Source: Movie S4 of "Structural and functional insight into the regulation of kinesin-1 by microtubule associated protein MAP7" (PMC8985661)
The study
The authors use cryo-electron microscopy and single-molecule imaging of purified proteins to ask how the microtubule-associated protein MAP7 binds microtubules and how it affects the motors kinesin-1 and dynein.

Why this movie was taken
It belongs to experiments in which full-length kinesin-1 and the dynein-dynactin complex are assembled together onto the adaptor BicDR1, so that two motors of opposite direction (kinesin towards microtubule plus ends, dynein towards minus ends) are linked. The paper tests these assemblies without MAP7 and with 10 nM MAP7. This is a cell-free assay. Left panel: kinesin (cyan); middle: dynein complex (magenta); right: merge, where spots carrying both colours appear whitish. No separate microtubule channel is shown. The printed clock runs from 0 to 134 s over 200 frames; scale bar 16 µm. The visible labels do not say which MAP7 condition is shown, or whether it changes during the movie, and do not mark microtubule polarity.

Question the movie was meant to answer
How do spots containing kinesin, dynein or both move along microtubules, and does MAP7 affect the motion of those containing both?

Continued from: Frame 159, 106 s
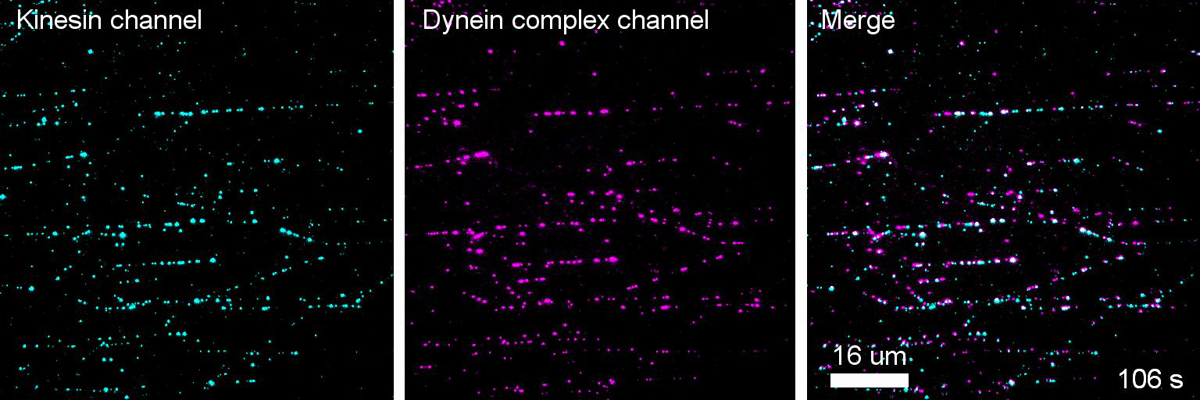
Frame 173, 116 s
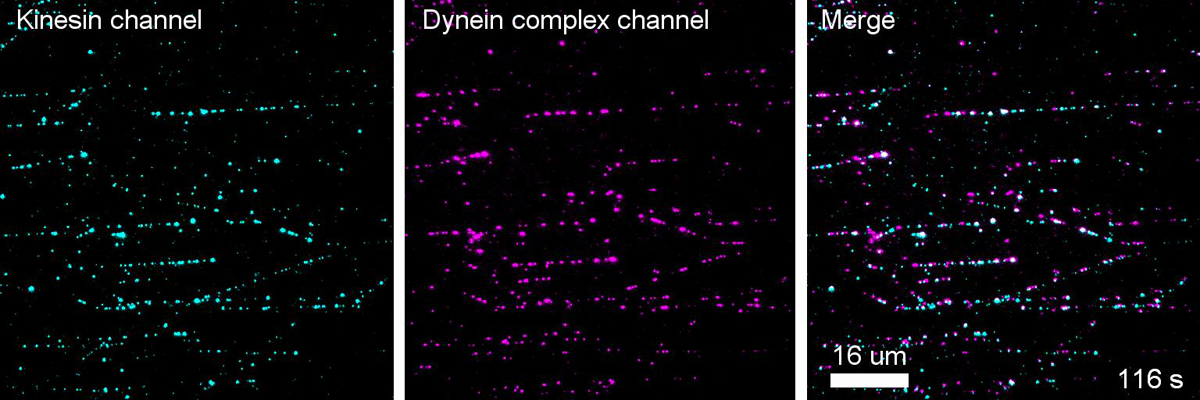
The large assembly that switched tracks at the crossing reaches the end of the horizontal filament and merges with the large dual spot there by 110–112 s. It has covered about 13 µm since leaving the crossing, at 0.3 µm/s, always in kinesin's direction. The merged spot stays brighter for kinesin than the end spot was alone, so it has gained motors although it soon looks compact again.

At 108–109 s a parked dual spot on the short filament right of centre comes apart: its dynein-rich part moves off toward the near end while the kinesin stays. By 116 s it has gone about 3 µm, at 0.4–0.5 µm/s and opposite to the kinesin walkers. Dynein freed from kinesin would head for the minus end like this, though two overlapping, unlinked spots could also part.

Above the crossing, kinesin spots walking forward one after another from the kinesin-rich group form a fine chain on the curved filament. On the left-edge filament a large kinesin-rich assembly advances several micrometres inward. MAP7's effect cannot be isolated.

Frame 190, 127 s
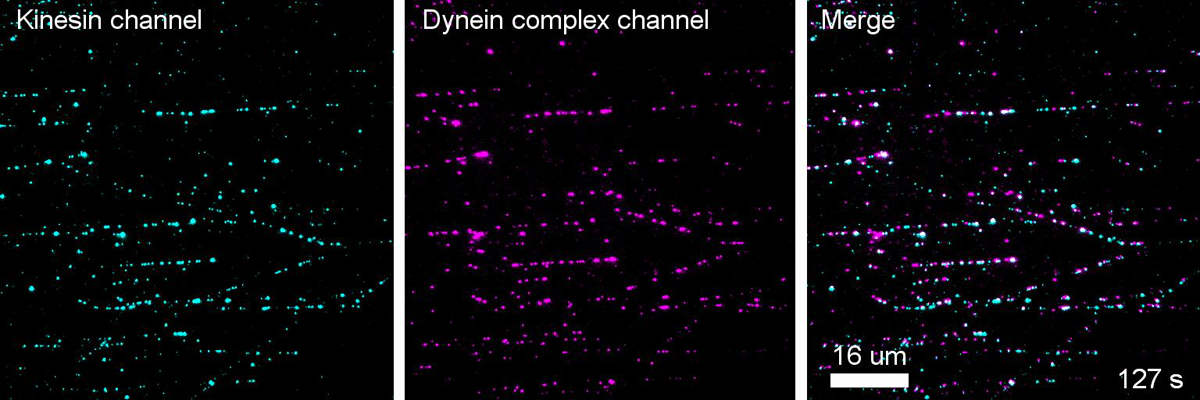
Kinesin spots file along the curved, oblique filament through the central crossing, each walking in the same direction. The fine chain above the crossing moves forward as separate spots, and beyond the crossing kinesin spots leave a large dual assembly and advance about 2–4 µm each toward the tip of the neighbouring oblique track. Parked dynein spots and the large dual assembly on the same line stay in place, so the filament is not gliding; the motors step along it.

Farther above, the dynein-rich spot released on the short filament keeps moving to that filament's near end, joins a dynein cluster there at about 119–122 s and then largely passes on or detaches by 126–127 s. It moves opposite to the kinesin traffic on that filament, as minus-end-directed dynein should, at about 0.4 µm/s, slower than the other dynein-only runs.

On the left-edge filament, the large kinesin-rich assembly gains about 4 µm toward the inner end at 0.3 µm/s. The end assemblies stay fixed. Direction again follows kinesin wherever kinesin is present on a mover, but MAP7's effect is unresolved.

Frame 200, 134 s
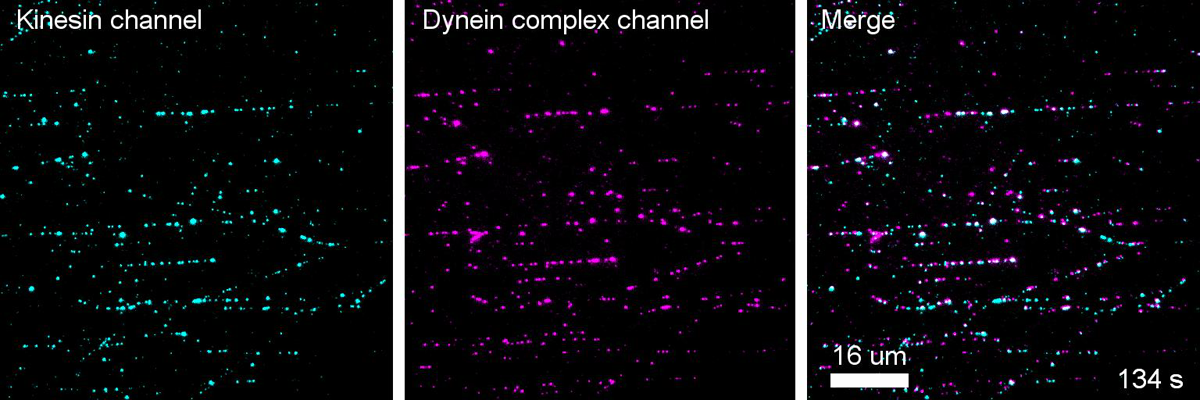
The traffic continues to the end with the same polarity. Beyond the crossing, kinesin spots walk another 1–3 µm toward the oblique filament's far end and bunch up, while dynein spots and the large dual assembly behind them stay fixed, so single motors are stepping and the track is not gliding. The rear thins because kinesin walks out of it.

On the left-edge filament the kinesin-rich assembly gains about 2 µm more and closes on the packed dynein before the inner end. Near it, small kinesin spots are strung along the start of the curved filament, at least one of them walking; a dynein spot appears at the front of this chain at about 129 s and is gone by 131–132 s, a brief binding event or a pass through focus.

Most dynein-only spots and many dual spots are still bound without net travel as the movie ends, so stalling remains common. But dual assemblies that make sustained runs do so in the direction of the kinesin-only spots, and dynein runs fast the other way only where no kinesin is detected. Without a known MAP7 condition, MAP7's contribution to this cannot be judged.

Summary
Kinesin-1 and dynein-dynactin burn ATP to step in opposite directions, and BicDR1 can hold both in one assembly. Here both motors decorate microtubules from 0 s. Many spots, above all dynein-only ones, stay bound without moving, but on each filament kinesin-only and dual-signal spots walk in one shared direction, mostly at 0.1–0.4 µm/s, and pile up at fixed ends. Since kinesin-1 steps to plus ends, these are plus ends.

One large dual assembly walks about 13 µm to a filament crossing by 40 s, waits until 66 s, then most likely switches filament and walks another 13 µm into an end assembly by 110–112 s. A second lands at 14–15 s, nearly stalls at 25–32 s, works through a parked kinesin-rich group, emerges smaller by 50 s and reaches the crossing at 88 s. Occasional dynein-only spots run the opposite way, at about 0.5–2 µm/s (for example 6–17, 33–44 and 87–112 s). At 108 s a dual spot splits, and its dynein-rich part heads for the minus end.

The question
The movie answers the motion question fairly well and the MAP7 question not at all. Over any 6 s about a quarter of dual spots and a third of kinesin-only spots move more than 0.6 µm, against a tenth of dynein-only spots. Dual spots that travel more than 1 µm go with the kinesin-only spots about nine times in ten, some of the exceptions lying at crossings. So in moving dual assemblies kinesin usually sets the direction, with dynein carried along or slowing it. Stalling is not proof of tug-of-war, since single-signal spots stall too, and overlap is not proof of co-assembly, although spots that travel together for many micrometres are probably linked. In a related assay with another adaptor, TRAK, assemblies holding both motors also moved toward plus ends, with or without MAP7, while MAP7 raised kinesin traffic (PMC10011603). Without a stated MAP7 condition or comparison here, its effect cannot be judged.

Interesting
1. A large dual assembly waits at a crossing for 26 s, then leaves on the other filament (66 s). Several motors could hold both tracks until one wins. Moderate confidence, since it overlaps a parked kinesin spot there. Labelled microtubules and sparser motors would test it.

2. A dual spot comes apart at 108–109 s and its dynein-rich part runs toward the minus end while the kinesin stays. Losing kinesin may free dynein to run. Low confidence: it is one event and may be two unlinked spots. Labelling the adaptor would show whether it leaves with dynein.

3. Dynein collects at plus ends, for example on the left-edge filament, where dual assemblies arrive at 20 and 105 s. Kinesin may carry inactive dynein there. Moderate confidence, since direct binding could add to it. Repeating the assay without kinesin, on polarity-marked microtubules, would separate the two.

